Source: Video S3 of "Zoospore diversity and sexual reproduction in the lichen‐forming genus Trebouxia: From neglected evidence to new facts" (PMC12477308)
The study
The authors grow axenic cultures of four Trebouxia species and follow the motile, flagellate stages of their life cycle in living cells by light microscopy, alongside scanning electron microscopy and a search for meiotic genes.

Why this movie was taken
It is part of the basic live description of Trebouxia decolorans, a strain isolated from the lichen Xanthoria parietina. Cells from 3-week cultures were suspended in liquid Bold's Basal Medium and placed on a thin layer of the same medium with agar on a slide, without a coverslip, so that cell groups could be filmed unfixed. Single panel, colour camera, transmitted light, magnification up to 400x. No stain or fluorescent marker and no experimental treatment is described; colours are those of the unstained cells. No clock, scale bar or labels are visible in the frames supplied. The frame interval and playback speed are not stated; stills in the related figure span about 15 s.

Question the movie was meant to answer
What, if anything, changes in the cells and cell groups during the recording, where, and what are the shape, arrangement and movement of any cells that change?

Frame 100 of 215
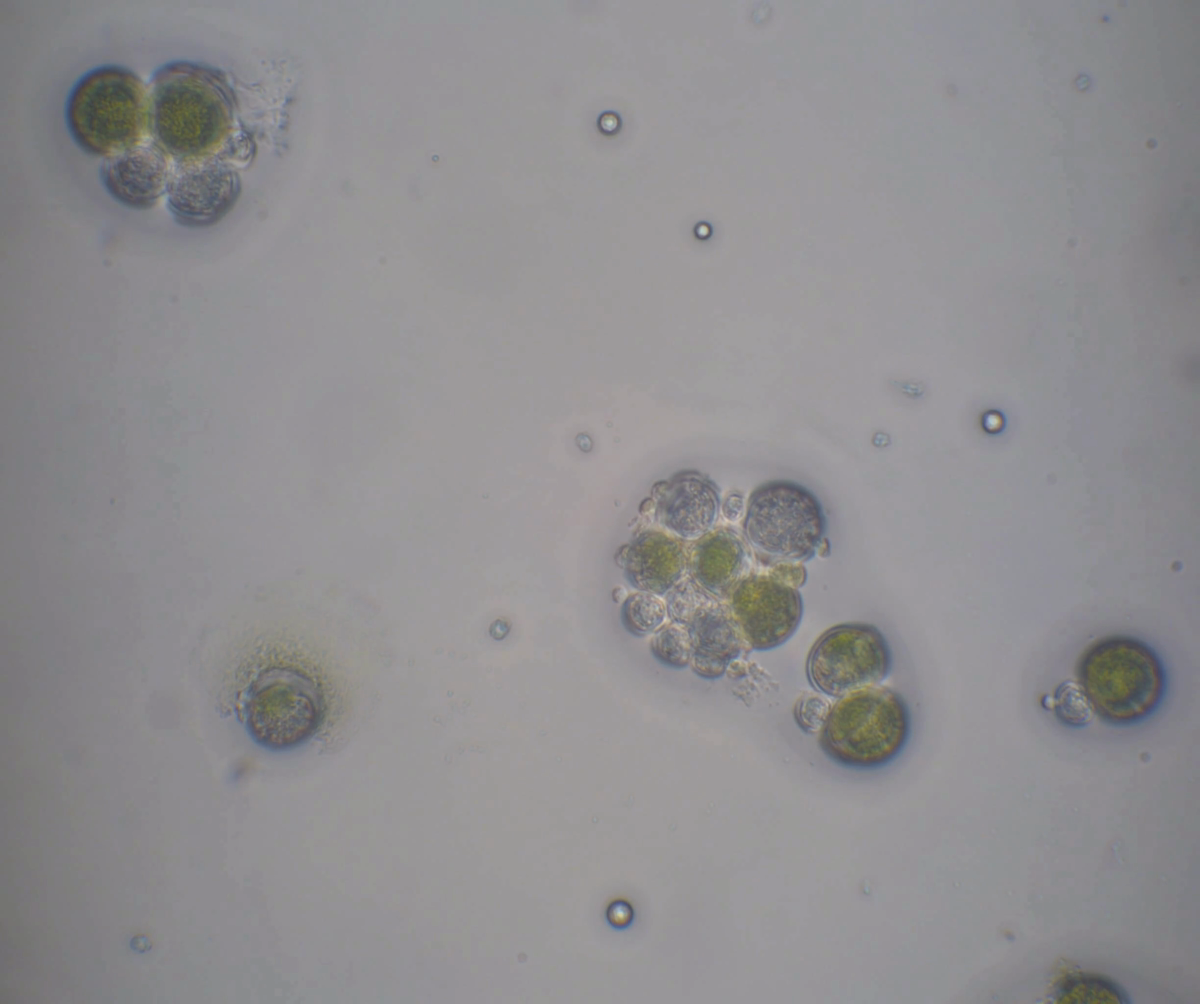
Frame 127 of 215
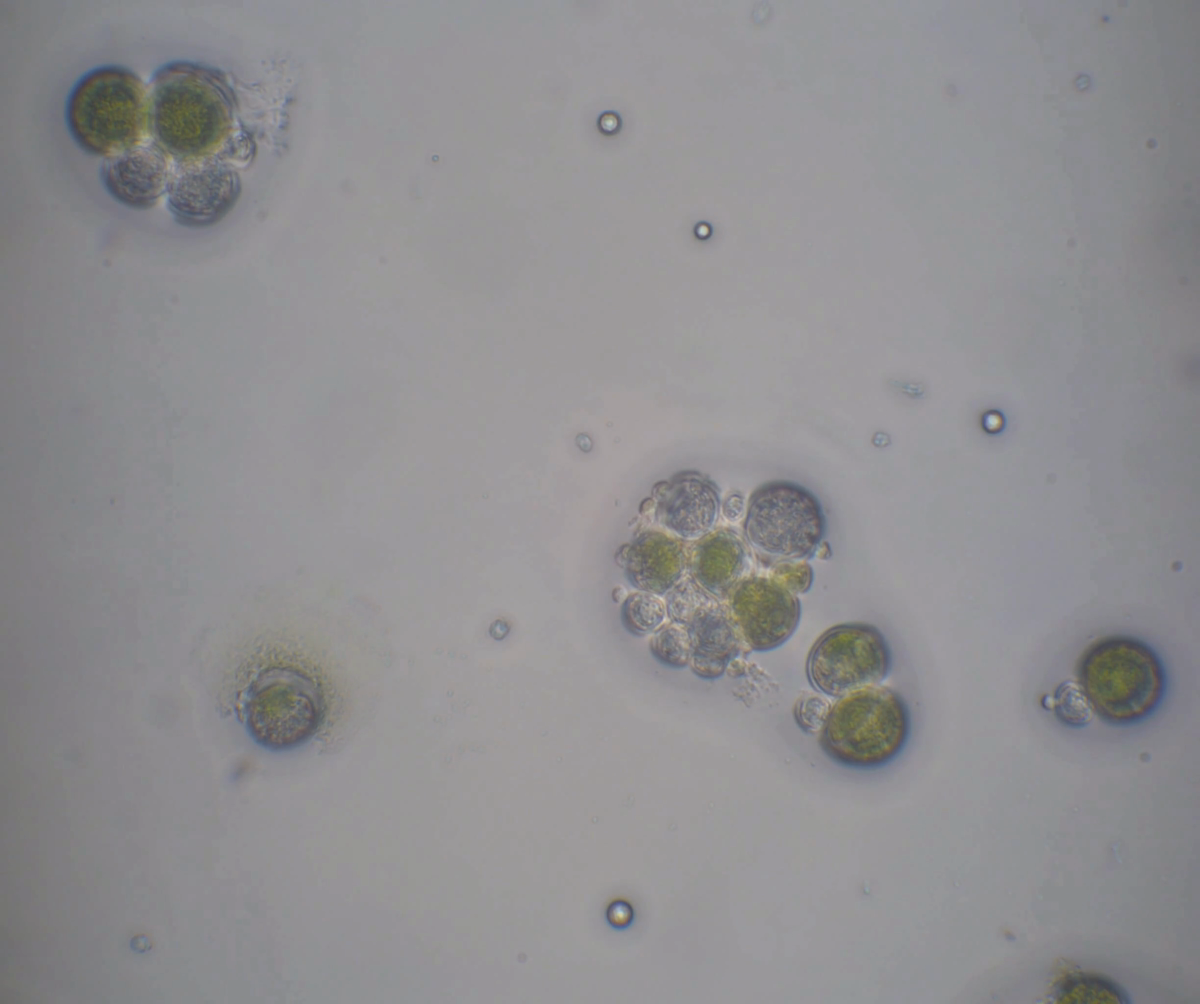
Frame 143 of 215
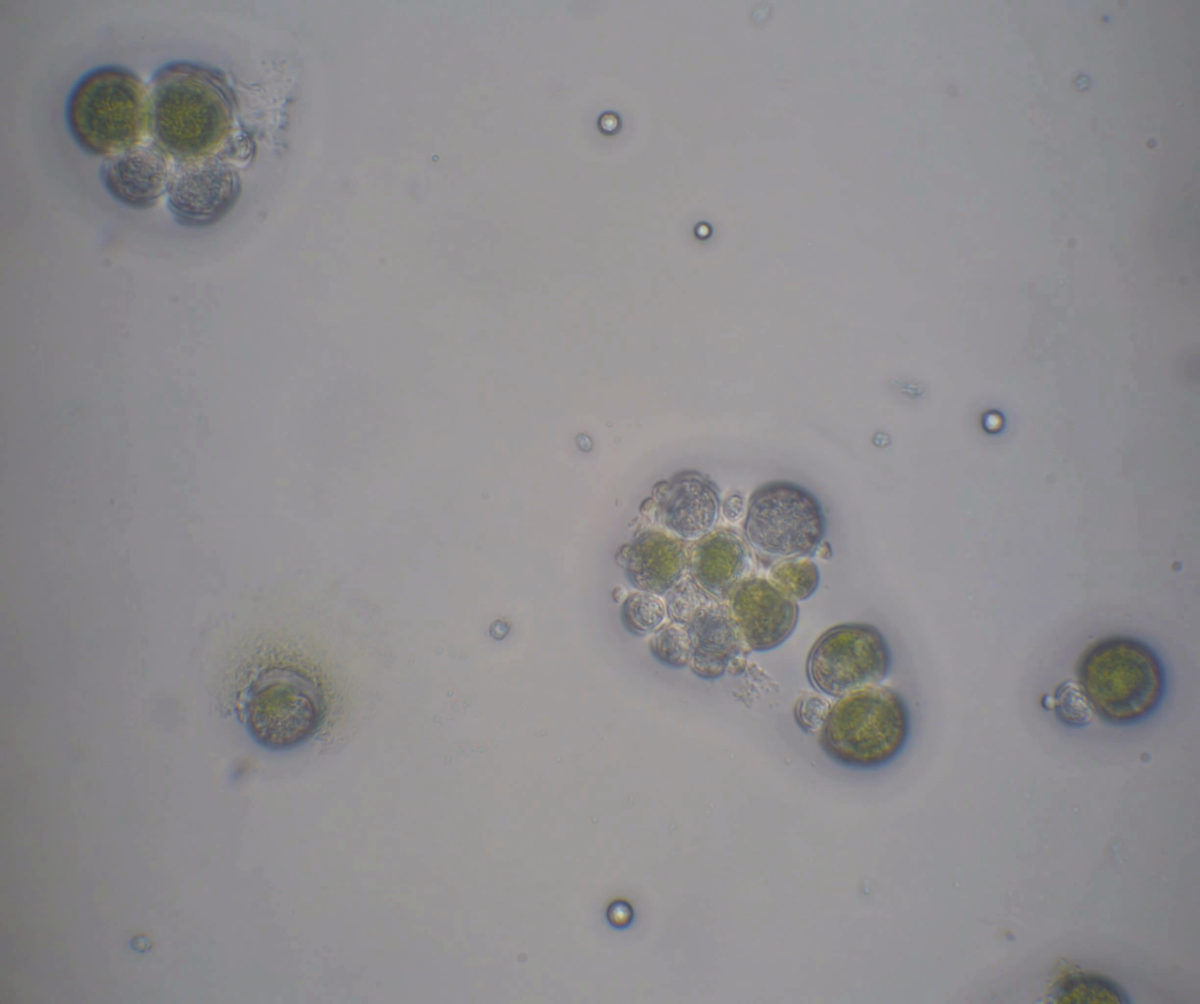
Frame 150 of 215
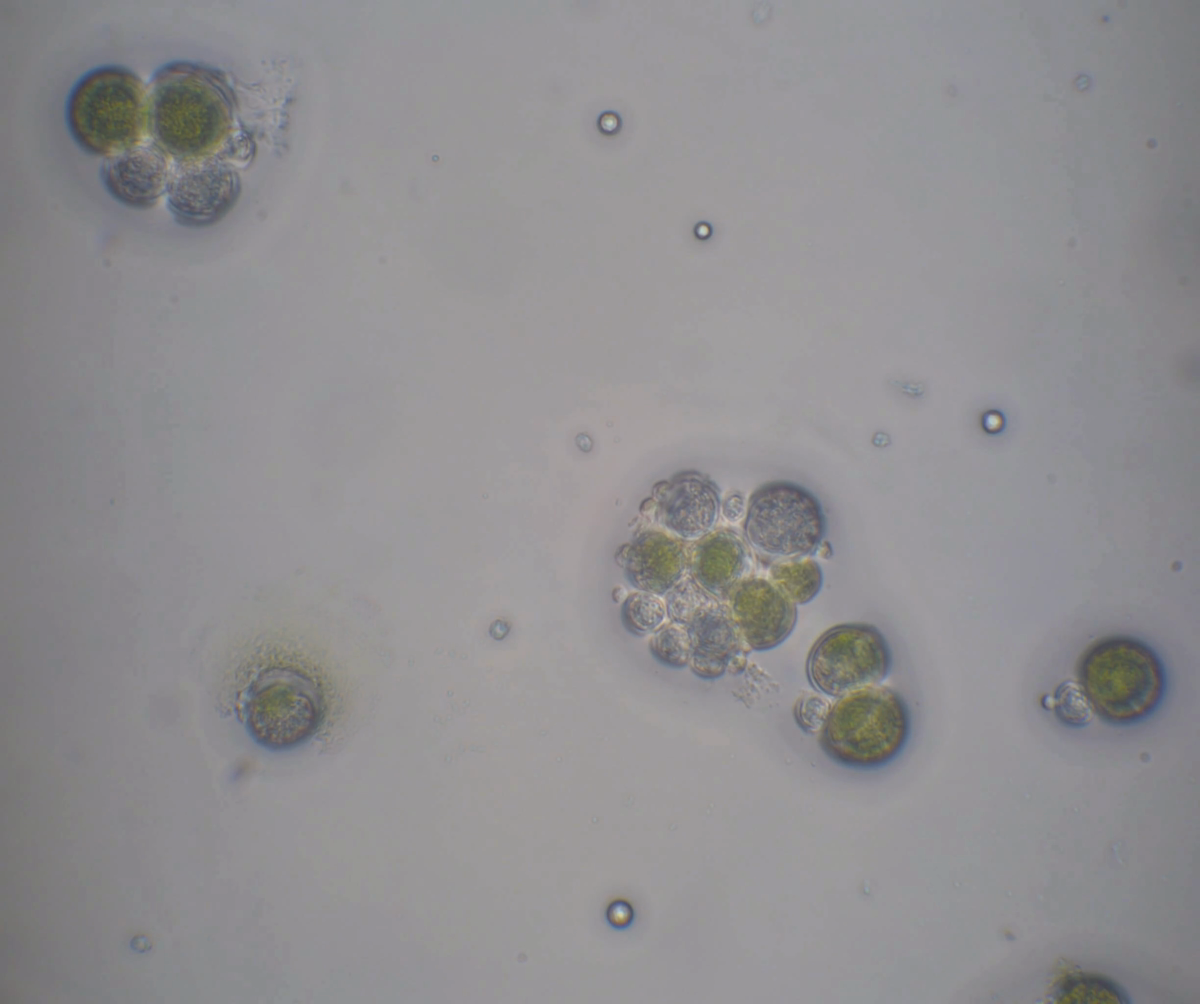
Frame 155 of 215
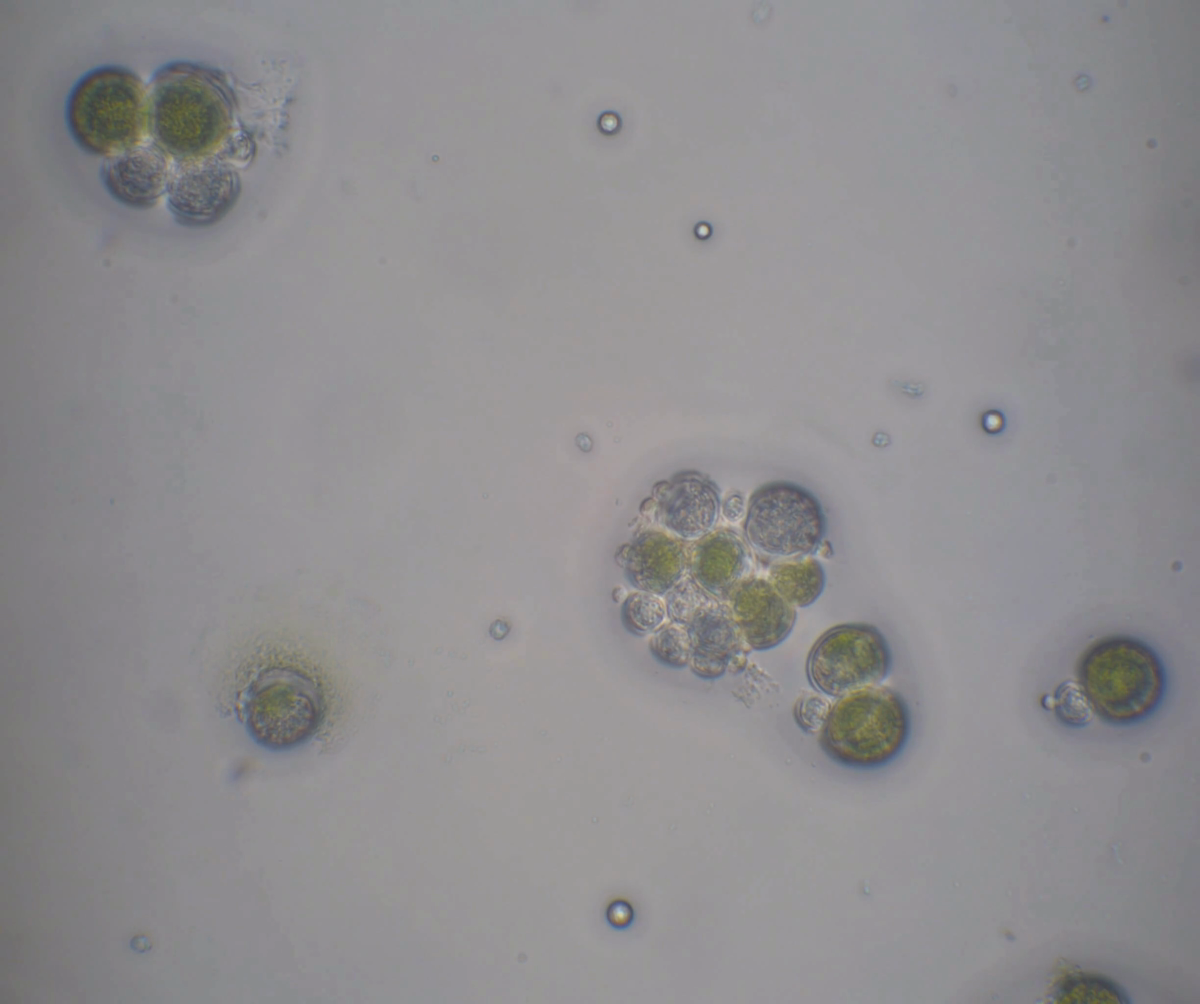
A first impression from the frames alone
Discharge has three phases: an abrupt breach, a long slow phase, then accelerating swelling until the sac breaks. Seen: the wall gives way in about one frame step at frame 78 and a small lobe forms by about 86. The lobe grows little to about 127 and steadily to 155. It then enlarges much faster to 178 and breaks at 183-184. A simple release of stored turgor should be fastest at the start and then decay. Inference: a second process takes over after the breach. Candidates are water uptake by a swelling matrix, a neck that widens, or progressive loosening of the mass. Established knowledge: spore release in a vesicle is known in other green algae, and the paper's Video S1 shows a similar sac, so the new element is the timing.

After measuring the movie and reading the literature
Algal spore sac bulges slowly, then speeds up
In one filmed cell of this lichen alga, the wall cracks in an instant, the spore mass first bulges out quickly but slows almost at once, and then comes out faster and faster until the sac around it breaks.

What is not tested comes first. One sporangium was filmed through its breach, and no movie varies osmolarity or gives orifice size, depth or a stated frame interval. The cause of the timing is therefore inference.

A sporangium of Trebouxia decolorans at the edge of a cell group opens and lets its spores out in a sac. The first reader saw three phases and argued that a second process must take over after the wall breaks.

The timing is real in this cell (1 of 1). The wall gives way between frames 77 and 78. A bulge advances at 1.28 px/frame, but within about fifteen frames slows to 0.22. It idles until about frame 110, then speeds up smoothly to 1.32 px/frame by 168-175. Before the breach the edge varied by only 0.125 px, and a purely decaying curve cannot fit what follows. Sac area, traced once by hand, behaves alike. Duplicate frames recur every 60 frames and show no gradual change of playback.

Two details correct the first description. The expected turgor-like decay is present, just after the breach. The later phases are one continuous acceleration rather than steps.

The late part is measured again in one of three other movies. In S1, same species, the front along one ray moves at about 0.006 px/frame at frames 250-420, 0.14 at 600-640 and 0.26 before rupture; a second ray rises less regularly, with a dip at 540-600. In T. vagua (S2) the front slows, then quickens before leaking, but only by eye and across a stage disturbance. S4 gave no isolable sac. None of the three shows a breach.

The driver is unsettled. Sac volume at rupture is roughly three quarters of the original sporangium under a simple shape assumption, so net swelling is not required; but the error is near 20%, and moderate swelling is not excluded. The mother wall retreats faster as the sac grows until about frame 160. Then contents leave the far wall and a clear space opens, so water or gel probably enters or expands there. I favour transfer against falling resistance. The radius of the free edge supports this up to frame 164 but not afterwards, when the fits fall and scatter, and the visible contact widens little. A swelling gel remains a serious rival. A second process is allowed but not required.

The paper reports spores leaving in a gelatinous sheath through a wall crack; Fig. 1E,F shows this cell from sac opening onwards. It gives no growth curve. Staged discharge is known in Actinoplanes and extrusion of a mass in Cladophora. What remains new is a time course from very few cells.

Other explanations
1. Water uptake by a swelling matrix, or water entering the mother shell, as main driver: about 35%. For: clear space behind the mass from f164; in S1 the mother keeps its outline and clears while the sac enlarges; the paper notes a gelatinous sheath. Against: sac volume need not exceed the starting volume, but that estimate is rough.
2. Spore movement or loss of adhesion loosening the mass: about 10%. For: spores resolve individually late. Against: no motility inside the sac was measured either way.
3. Playback change, rotation, drift or focus: about 5%. Against: regular duplicates only, stable neighbours, two rays and area agree after about f100; S1 repeats the late rise, although S1 has a focus/position shift of about 1 px near frames 580-650.
4. Contribution from flattening on agar or escape from confinement beside the colourless cell: not excluded. The lobe starts wedged there and the mother's lower edge is displaced about 5 px outward by f117, so part of the early front movement may be displacement.

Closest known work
Nearest opened: PMC12477308 (source): same event, crack and sheath. Left as new: only the time course in one sporangium, with the late part in a second.
PMC12691653 (opened, passages): Actinoplanes sporangium dehiscence in three stages, with water swelling of a matrix before envelope break. Same: staged release ending in envelope failure. Differs: bacterium, no sac through a crack, no front curve in the passages read.
PMC12729994 (opened, passages): Cladophora sporangia rupture and expel a mass in which swarmers mature over about 30 min. Same: green alga, mass extruded first. Differs: slower, no growth curve in the passages read.
PMC9405249 (opened, passages): Trebouxia lynnae zoospore ultrastructure; no discharge kinetics found.
PMC8703672 (opened, passages): Chloroidium autospores freed by apical rupture; no sac or timing.
PMC12818911 (abstract only): pressure regulation in chytrid sporangia.
From memory only, not checked: older oomycete and green-algal work on vesicular discharge may contain similar curves.

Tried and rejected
Against or inconclusive: S1 ray 1 is not monotonic (0.054 px/frame at 480-540, 0.035 at 540-600, 0.155 then 0.147 at the end) and has a false jump near 450 from a passing rod; S1 ray 2 rises throughout from 420 (0.026, 0.039, 0.047, 0.142, 0.256, 0.262). S2 front moves fast at first, slower in the middle and faster before leaking, by eye on a kymograph with a disturbance at about f77-105; its edge was not tracked numerically. Chroma segmentation failed because sac and mother are both green, so areas were traced by hand once. Mother circle fits became unstable and failed from f164. Free-edge radius fits are erratic after f164. The diagonal lobe ray follows the mother edge before about f100. The edge script stopped on missing values after f175. Debris and static-cell noise are not a usable clock. Nine literature searches found no discharge curve.

